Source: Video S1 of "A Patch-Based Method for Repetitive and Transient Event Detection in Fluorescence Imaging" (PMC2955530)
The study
The authors develop software that automatically detects and counts fluorescent spots that suddenly appear or vanish in live-cell movies, and test it on synthetic sequences and on cells imaged by wide-field and TIRF microscopy, with and without perturbations.

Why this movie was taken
It is an untreated (labelled WT) example from the wide-field set. An M10 melanoma cell stably expresses Langerin-YFP, a trans-membrane receptor that is endocytosed and recycled (shown in grey). Each frame is a maximum projection along z of 4 planes; nominally one stack per second for about 2 min, 200 ms exposure per plane. The frame number is printed; no scale bar. The blue line is the automatic cell outline. Software marks: green, detected appearance; red, detected disappearance. In the file the image is on the left (the caption says right). On the right are settings, running figures and two graphs: intensity inside (orange) and outside (grey) the cell, and the distribution of patch distances used for detection.

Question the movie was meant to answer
How does Langerin-YFP fluorescence behave over time in an untreated cell, and where and when does the software mark events?

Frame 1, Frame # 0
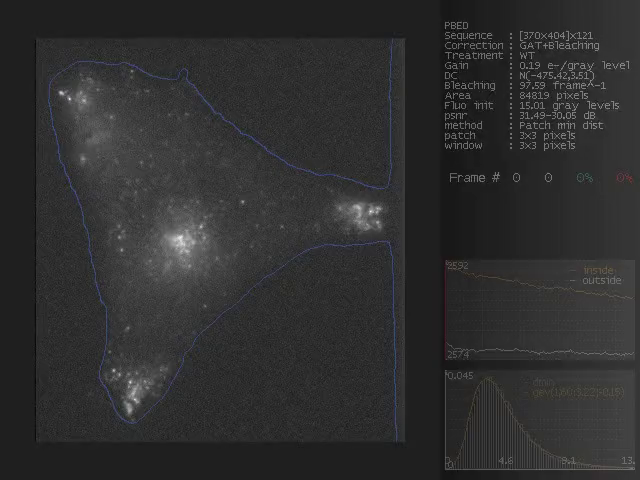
This M10 melanoma cell keeps Langerin-YFP, a transmembrane lectin, in continuous circulation between its surface and its endosomes. Other work shows that Langerin is internalised, passes through sorting endosomes, and returns to the plasma membrane from a pericentriolar recycling compartment, under the control of Rab11A, myosin Vb and Rab11-FIP2 (PMC3618057). Small carriers travel between these stations. In this line the YFP faces the vesicle lumen (PMC3618057) and is pH-sensitive, so fusion with the plasma membrane can first brighten a spot (PMC5525284) before its cargo spreads and the spot fades. A carrier that buds off, arrives or leaves can change just as abruptly. The experiment asks where and when such sudden changes occur in an untreated cell.

At the start the cell is polarised into three arms, and its Langerin is very unevenly distributed. A bright central cluster with a hazy surround is probably the pericentriolar recycling compartment. Dense groups of puncta fill the arm tips, probably peripheral endosomes, while sparse single puncta between them are candidate carriers. The faint glow across the cell probably combines surface Langerin, unresolved vesicles and out-of-focus light.

No events are marked yet, as detection needs frames to compare. The plotted whole-movie trace declines slowly inside the cell, which fits YFP bleaching better than loss of receptor.

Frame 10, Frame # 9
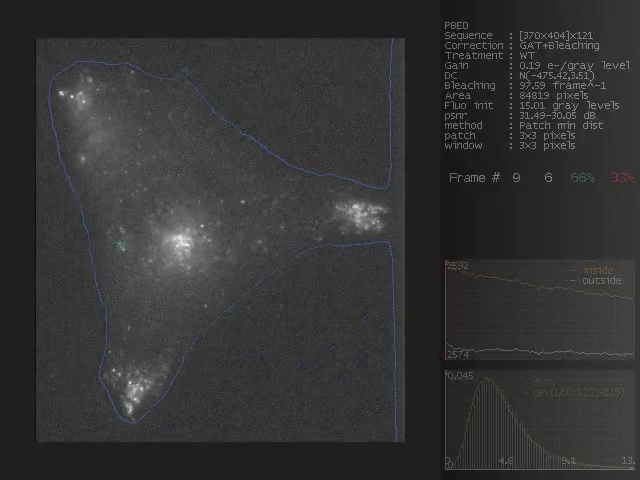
Langerin's large stores hold steady over these roughly nine seconds, while a few small carriers change quickly around them. The presumed recycling compartment and the arm-tip endosome clusters keep their places, although individual puncta within them shift slightly. This suggests that traffic is moving only a small part of the receptor pool at a time.

The software has counted six events, four appearances and two disappearances, each mark drawn about one frame before the change it reports. Four fall on one small group of puncta between the central compartment and the nearest cell edge: a disappearance at frame 3, an appearance at 5, a disappearance at 7 and another appearance now. Bright puncta stay there throughout, and the one marked at frame 7 only dims. Such alternation probably reflects endosomes jostling, exchanging carriers or moving in depth, more than a series of separate fusions. Repeated carrier arrival and fusion remains possible, since wide-field imaging cannot show whether a lost spot reached the plasma membrane.

Near the base of the arm that reaches the field's edge, a mark at frame 8 is followed by a small punctum at frame 9. It is probably a carrier that has just come into view; its direction is not yet known.

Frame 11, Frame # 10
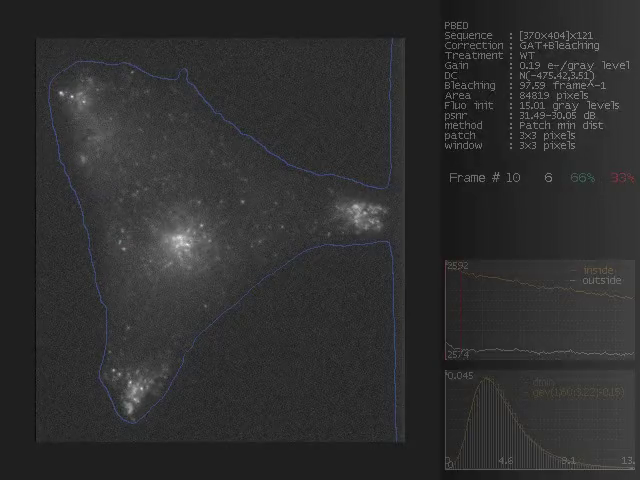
The software's count stays at six over this second, yet one Langerin carrier is moving: the small punctum seen a second ago at the base of the field-edge arm now lies closer to that arm's endosome cluster. One step outward fits transport toward the arm tip but cannot yet show a run.

The puncta group between the presumed recycling compartment and the nearest edge, marked for an appearance a moment ago, is still there as about three separate spots, one slightly elongated. Receptor that had just been released by fusion would be expected to spread into the membrane and fade, so this persistence slightly favours endosomes that arrived, regrouped or moved in depth. One second is too short to exclude a carrier that is docked and waiting to fuse.

Two bright puncta beside the central compartment also hold their positions, so they are probably paused or tethered rather than on a microtubule run. The central and arm-tip stores keep their shape. Spots look crisper throughout the cell at once, which is probably video compression rather than Langerin gathering into vesicles.

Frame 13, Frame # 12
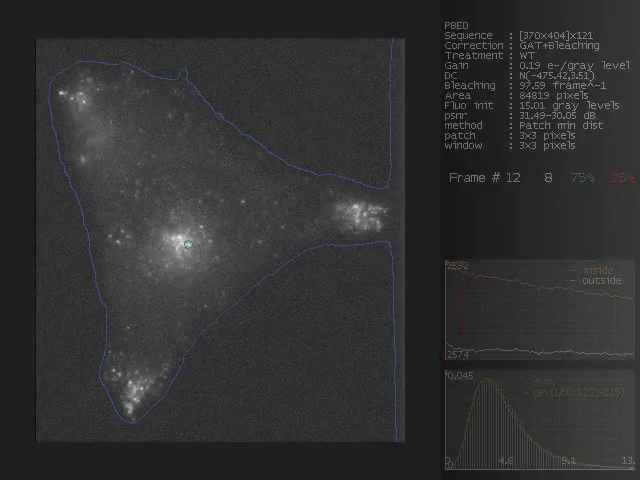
A Langerin carrier now completes an outward run into the arm that reaches the field's edge. From the arm's base at frame 9 it steps forward at frames 10 and 11 and is at the margin of the endosome cluster at frame 12, fainter but still on course. Such a run is probably kinesin moving along a microtubule, supplying receptor to the peripheral endosomes. The appearance marked at this margin at frame 11 belongs to the same carrier, so it is an arrival rather than a fusion.

The software adds a second appearance at frame 12, inside the presumed recycling compartment, making six appearances against two disappearances. It lies within the densest Langerin signal, so it is probably a tubule or vesicle that moved, budded or rose into focus; no approaching track is visible there.

In the group toward the nearest edge, one of the two brightest puncta, present since the start, is gone at frame 12 while its close neighbour brightens. The two endosomes have probably merged or come to overlap, a change that the software did not mark. The two bright puncta beside the centre stay put, and both kinds of store keep their overall shape.

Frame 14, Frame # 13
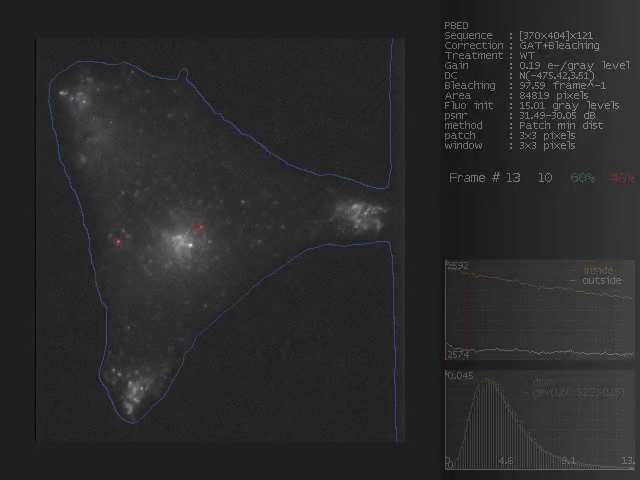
Langerin carriers now register losses rather than gains: the software adds two disappearances and no appearances, giving six against four. One of the two puncta beside the presumed recycling compartment, which I had read as paused or tethered, is no longer distinct at its mark after holding for about twelve seconds, while its neighbour stays. The carrier may have fused with the plasma membrane, merged into the compartment, moved away or left focus; no spreading halo is visible to single out fusion.

The other loss is marked in the restless group toward the nearest edge, on the punctum that brightened a second ago. It still shines inside the mark, but marks run about a frame ahead of the picture, so this says nothing yet about its fate.

The spot announced in the central store now shows itself: within one second it roughly doubles its contrast against the surrounding store. An endosome or tubule that concentrates receptor or rises into focus would explain so quick a change in place. The large stores otherwise hold their shape.

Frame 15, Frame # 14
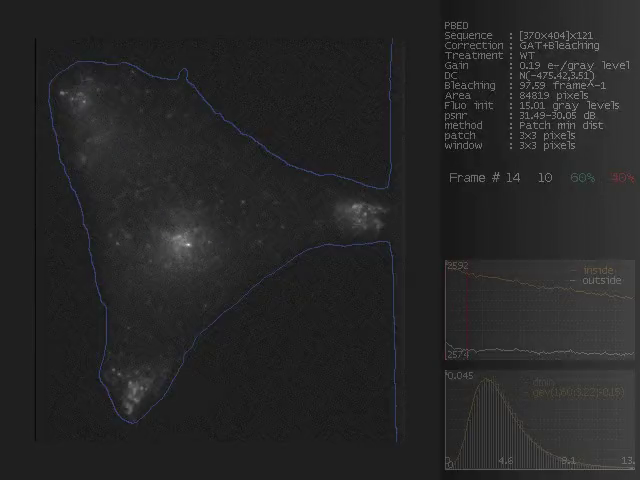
Langerin traffic shows no new abrupt change over this second, and the software's count stays at ten, six appearances to four disappearances. The bright spot within the presumed recycling compartment has now held for about one second at the same place. That favours a receptor-rich endosome or tubule over a carrier passing through, although the cause of its appearance remains open.

In the group toward the nearest edge, the punctum just marked as a disappearance has dimmed but is still visible, while its companions have faded more. A loss spread over more than one second fits gradual release, a slow move out of focus or departure better than instantaneous discharge, but part of the dimming is shared and therefore imaging. No distinct punctum has clearly returned at the loss beside the compartment, so that carrier's fate is still unknown.

Faint puncta soften across the whole cell together, which is probably compression or focus rather than coordinated release. The arm-tip stores keep their places.

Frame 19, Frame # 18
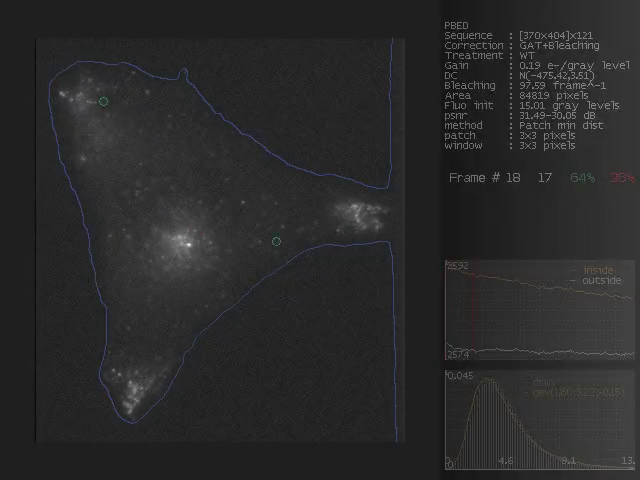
Langerin carriers leave two arm-tip endosome stores toward the cell body. In the arm farthest from the field's edge, a loss is marked at the cluster's inner margin at frame 17, and at frame 18 a thin streak of Langerin stretches out from the cluster toward the cell body, with an appearance marked just ahead of it. Marks run about a frame early here, so both belong to one tubule or carrier pulling out, probably along a microtubule.

At the field-edge arm, appearances marked at frames 15 and 17 follow a single punctum that emerges at the cluster's margin by frame 16 and shifts toward the cell body by frame 18. A loss marked inside that cluster leaves its endosomes visible. Over these four seconds the software adds seven events, reaching about eleven appearances against six disappearances, so one carrier can supply several counts.

The punctum marked as lost at frame 13 in the group toward the nearest edge has faded completely by frame 16. Fusion is possible there, but no halo spreads. The bright central spot has held for about five seconds, strengthening the case for a retained endosome or tubule.

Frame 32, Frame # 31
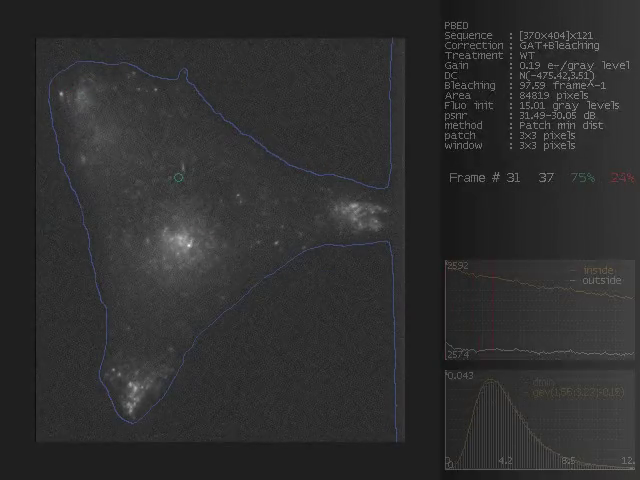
Langerin carriers now run from two arms toward the cell's centre. The carrier that left the arm farthest from the field's edge at frame 18 pauses just beside its cluster until frame 24, runs along the cell's flank at frames 25 and 26, passes close by another punctum, then turns inward and heads for the presumed recycling compartment. From frame 27 to 31 it advances almost continuously, covering roughly a fifth of the cell's length, and is often drawn out along its path. Such runs are probably dynein on microtubules, with a change of track at the turn. A second carrier follows along the flank from frame 29 and halts near the turning point by frame 31. From the field-edge arm, the punctum that emerged at frame 16 creeps along the cell margin toward the cell body.

Appearance marks sit just ahead of these carriers because marks run a frame early, so each carrier is counted several times. That helps explain the rise to about 28 appearances against nine disappearances; the tally is not a fusion rate.

The far arm's cluster has lost several distinct puncta, partly by this departure. A punctum that arrived at frame 19 between the centre and the field-edge arm has stayed since, probably tethered, and the bright central spot persists.

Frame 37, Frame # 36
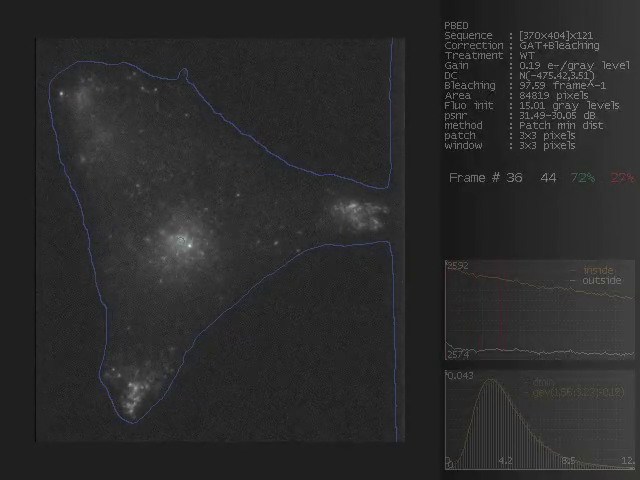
The travelling Langerin carrier abandons its inward course and turns almost at right angles, short of the presumed recycling compartment, then runs sideways toward the flank opposite the field-edge arm. Its elongated signal lies along the new direction by frame 34, and by frame 36 it is a compact punctum again, slowing. Dynein on one straight track now looks too simple: a switch between crossing microtubules or between motors is likely.

A second carrier heads inward at the same time. Of two neighbouring puncta near the flank between the field-edge arm and the far arm, one leaves its place after frame 32, where a disappearance is marked, and then moves step by step toward the compartment through frame 36, while its companion stays put. The appearance marked at frame 33 is this same carrier, so its loss and its gain both record departure, not fusion.

The software reaches about 32 appearances and 12 disappearances, several from these two carriers. Meanwhile the punctum from the field-edge arm has paused at the cell margin. The newest appearance, inside the central compartment, lies beside the persistent bright spot and probably reflects local rearrangement.

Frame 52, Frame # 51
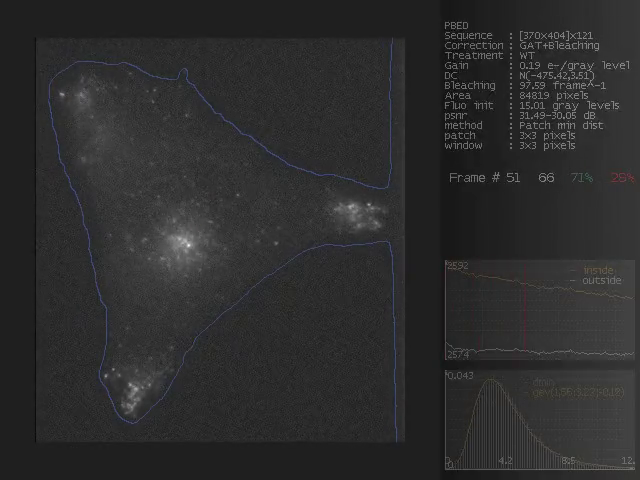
Two Langerin carriers now reach the presumed recycling compartment. The one that set out from near the upper flank at frame 33 arrives at the compartment's margin at frame 39. The one that came from the far arm, paused after its sideways run, shifts a little at frame 39, then turns again and runs straight in, reaching the margin at frame 43, about 25 seconds after leaving its arm. It rests there to frame 46 and is then no longer distinct, so it has probably merged with the store. Disappearance marks at frames 38, 40 and 42 only follow its movement. Such deliveries fit peripheral endosomes sending receptor to the centre, probably by dynein.

Meanwhile the punctum from the field-edge arm resumes its course along the cell margin toward the cell body until about frame 42, then is lost from view; fusion, departure and defocus remain open.

From about frame 47 another carrier leaves the compartment's margin toward the field-edge arm and is clear of it by frame 51. The software adds about 17 events by frame 44 but only five in the next seven seconds, reaching about 47 appearances and 19 disappearances. The bright central spot and the tethered punctum persist.

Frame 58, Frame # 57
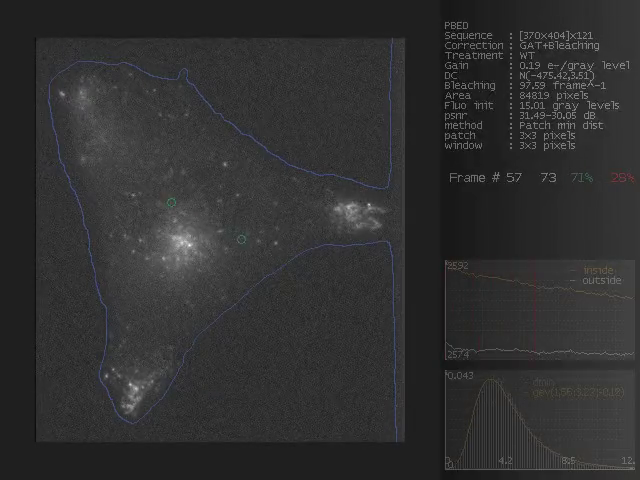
A Langerin carrier that left the presumed recycling compartment turns back. It moves out toward the field-edge arm until about frame 54, then reverses and by frame 57 is heading back to the compartment. The appearances marked at frames 53 and 55 both belong to it. Reversal within a few seconds suggests that both kinesin and dynein are attached and compete.

At the far arm's flank, the endosome that had halted near the turning point of the earlier carriers breaks away. It shifts toward the cell body, is marked as lost at frames 54 and 55, and is found farther inward by frame 57, while a neighbouring punctum stays. These losses are departures, the counterpart of the appearances that ran ahead of earlier carriers, so losses are overcounted too.

Near the flank joining the field-edge arm to the far arm, an appearance is marked at frame 56 and a bright compact punctum stands there at frame 57, with no visible approach. It may have run in quickly, risen into focus or brightened on fusion; no receptor is seen spreading.

The software adds seven events in six seconds, reaching about 52 appearances and 21 disappearances. The large stores persist.

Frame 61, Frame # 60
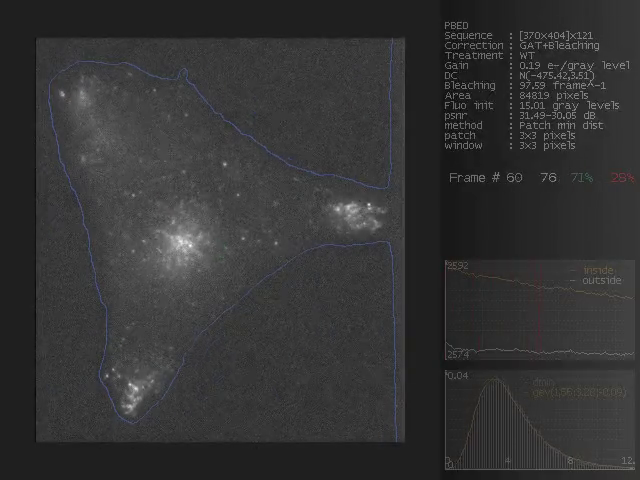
Langerin traffic stays low and sits around the presumed recycling compartment. The carrier that had turned back toward it comes in at frame 58, drawn out into a short streak at the compartment's margin, and is inside the margin by frame 60, completing an excursion of about thirteen seconds. The appearance marked at frame 59 lies at this arrival. The software adds three events, none at frame 60, reaching about 54 appearances and 22 disappearances. The other appearance, on the opposite margin at frame 58, probably marks a tubule or vesicle shifting there.

Between the compartment and the group toward the nearest edge, one punctum is marked as lost at frame 59. It is still visible at frame 60, slightly displaced toward the compartment, while its companion stays. So the mark does not show receptor being discharged; the endosome may be starting to move.

Two recent arrivals look like paused carriers. The punctum between the centre and the field-edge arm has held since frame 58, and the bright one toward the opposite flank since frame 57. Lasting even this long argues mildly against prompt fusion at either site.

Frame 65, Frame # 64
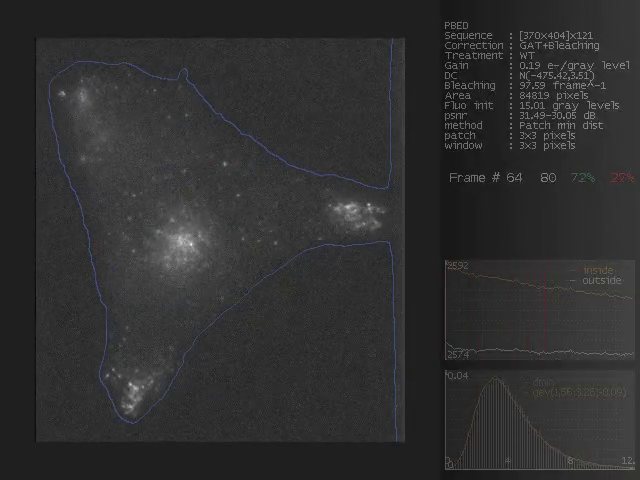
A Langerin carrier leaves the margin of the presumed recycling compartment and heads toward the far arm. The punctum marked as lost at frame 59 is gone from its place at frame 61; at frame 62 a short streak lies just beyond, and at frames 63 and 64 a compact punctum lies successively farther out. The appearance marked at frame 62 is probably the same carrier, so one departure has been counted as a loss and a gain. This is probably kinesin-driven transport and fits receptor being returned from the compartment to the periphery.

The software adds four appearances and no losses between frames 61 and 63, then nothing at frame 64, reaching about 58 appearances and 22 disappearances. This does not mean that the cell is gaining receptor, since movement alone creates appearances. The mark at the outermost tip of the far arm falls on an endosome that was already bright. The marks beside the compartment and near the base of the field-edge arm leave no lasting punctum; brief carriers, focus changes or unresolved fusion flashes could explain them.

The two paused carriers still hold their places, about six to seven seconds after appearing, strengthening the case for tethering.

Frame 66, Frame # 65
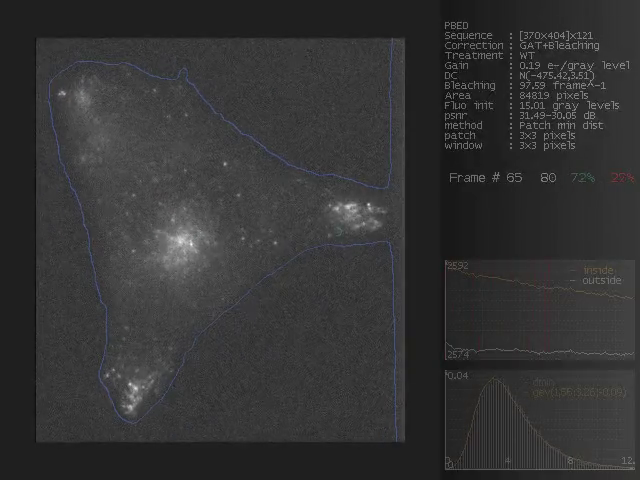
The software's count pauses over this second, at 80, about 58 appearances and 22 disappearances, but Langerin is still being moved: the carrier outbound from the presumed recycling compartment has advanced a little farther toward the far arm, more slowly than before. A slow step below the detection threshold shows that an unchanged count does not mean that transport has stopped.

The bright punctum near the flank joining the field-edge arm to the far arm keeps its place and compact shape, and the separate puncta between the central compartment and the field-edge arm also stay put. Receptor just released by fusion would be expected to spread and fade, so these are most simply intact carriers, probably tethered, although docking before a later fusion remains possible.

The presumed recycling compartment keeps short strands fringing its core, with the persistent bright spot still inside. The strands could be tubules, consistent with a recycling compartment.

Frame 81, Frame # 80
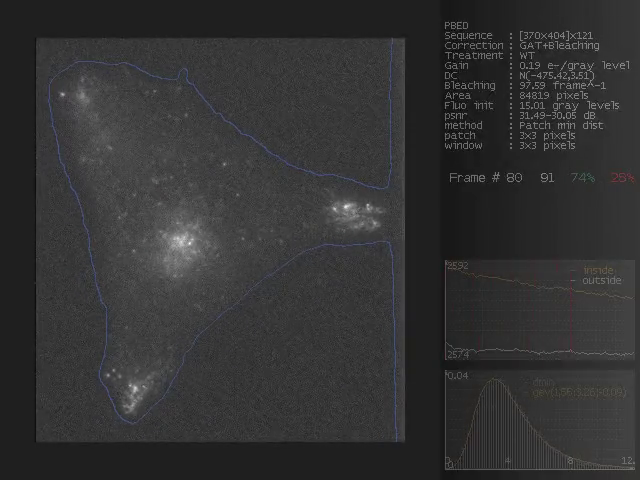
A Langerin carrier from the presumed recycling compartment reaches the far arm. It continues outward from frame 66 to 68, probably swerves at frames 69 to 70, then runs on and by about frame 76 to 77 lies beside the endosomes on that arm's inner side, some sixteen seconds after it left the compartment. An appearance at frame 70 and a disappearance at frame 74 are marked along this path. It is the outward counterpart of the earlier delivery to the centre, probably by kinesin, so the two stores exchange receptor in both directions.

The software adds 11 events in 15 seconds, about six of them between frames 72 and 75 but only one afterwards, reaching about 68 appearances and 23 disappearances. At frame 75, one appearance falls on or beside the long-lived bright spot in the compartment and probably marks local brightening or movement.

Of the puncta between the centre and the field-edge arm, the one that arrived at frame 19 stays until about frame 76, then fades within a second or two. A loosened tether, a shift in depth or fusion could explain it. The flank punctum persists, dimmer, after about 23 seconds, further supporting tethering. The field-edge cluster has regrouped and shifted slightly toward the cell body.

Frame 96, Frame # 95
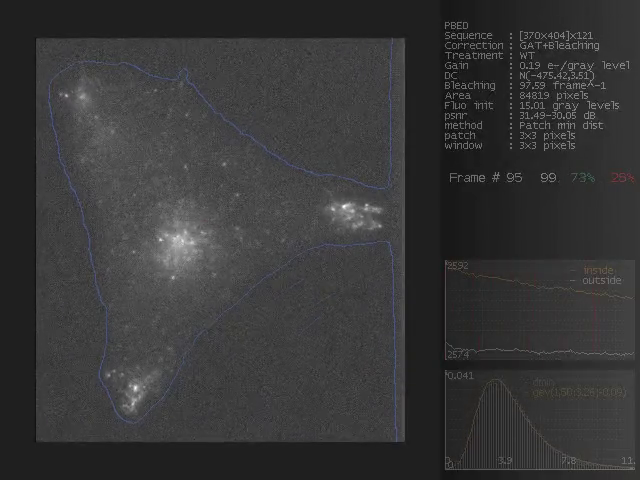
The brightest Langerin endosome at the outermost tip of the far arm comes apart. Steady until frame 80, it resolves by frame 82 into two neighbouring puncta, the outer one much fainter, and both then keep their places. Fission of one endosome or separation of two that had overlapped would explain this better than fusion, although the disappearance marked there at frame 81 records only a loss.

The software adds about eight events in 15 seconds, reaching about 73 appearances and 26 disappearances. At frame 88 a loss is marked at the margin of the presumed recycling compartment facing the field-edge arm, and at frame 90 an appearance just beyond it, where a faint punctum then stays for several seconds and drifts slightly outward. A departing carrier could link the two, but no connecting track is visible. Near the third arm, a punctum moves along the cell margin toward the cell body from frame 89 to 94, covered by two appearance marks.

On the compartment's side toward the nearest edge, a bright punctum holds still from about frame 87, probably tethered. Another appears at the margin facing the third arm at frame 82 and by frame 95 has shifted slightly outward, perhaps the start of an exit. The flank punctum persists after about 38 seconds.

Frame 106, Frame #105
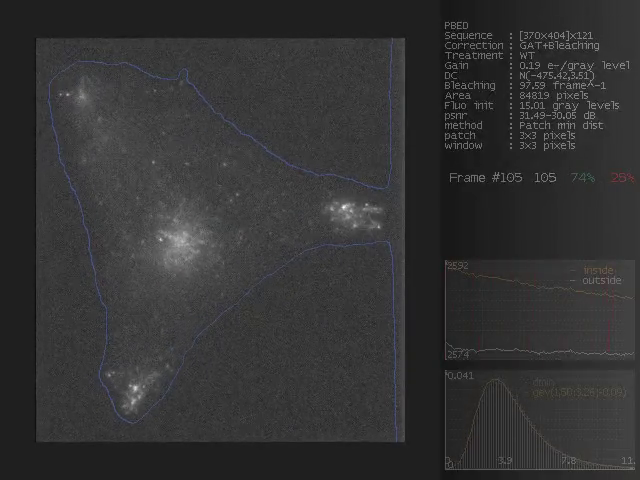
A small Langerin carrier leaves the margin of the presumed recycling compartment, supporting the start of an exit I suspected at frame 95. The punctum facing the third arm holds until frame 99, when a loss is marked on it and an appearance just farther out. At frames 100 to 102 it steps outward, and by frame 103 it is a faint streak, bending toward the nearest edge. This is probably kinesin-driven outward transport on a microtubule, fitting receptor recycling. It is then no longer distinct; without a halo, fusion, departure and defocus remain open. A fainter punctum beyond the compartment's opposite margin seems to move the other way, back into the compartment, between frames 97 and 101.

The bright spot inside the compartment, present since frame 13, weakens from frame 98 and is gone by frame 102. It lasted nearly ninety seconds, so it was a long-lived endosome or tubule that then left, dispersed or sank out of focus.

Another punctum appears by frame 97 between the centre and the far arm and stays for at least eight seconds, so it is probably a carrier that paused. The software adds six events, reaching about 78 appearances and 27 disappearances. The flank punctum, about 48 seconds old, and the one on the compartment's margin remain, consistent with tethering.

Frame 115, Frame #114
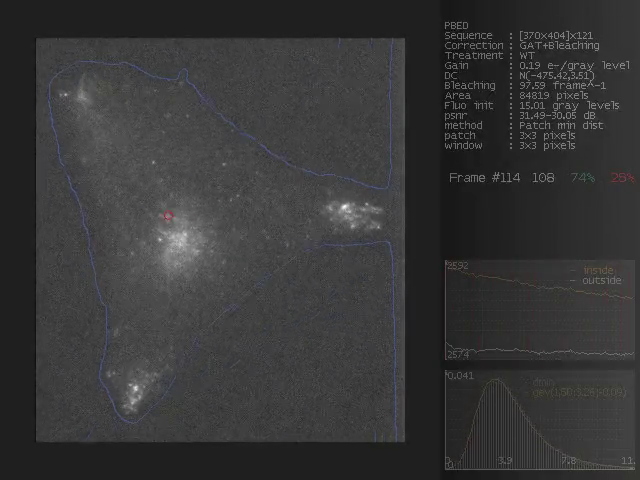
Langerin traffic is at its quietest so far: in nine seconds the software adds only three events, reaching about 80 appearances and 28 disappearances, while the stores keep their places. The appearance at frame 108 falls within the dense core of the presumed recycling compartment, so it probably marks a tubule or endosome shifting or changing depth. No carrier is seen reaching it.

Toward the base of the field-edge arm, a faint punctum is marked at frame 111 and still visible a second later, fitting a carrier that moved or rose into view and paused. At frame 114 a loss is marked among small puncta fringing the compartment toward the far arm. Departure, merging or fusion could explain it, but the picture softens across the cell then, and no outgoing track or halo is visible.

The flank punctum has now held for about 58 seconds, and the one between the centre and the far arm for about 17, so prompt fusion is unlikely for both.

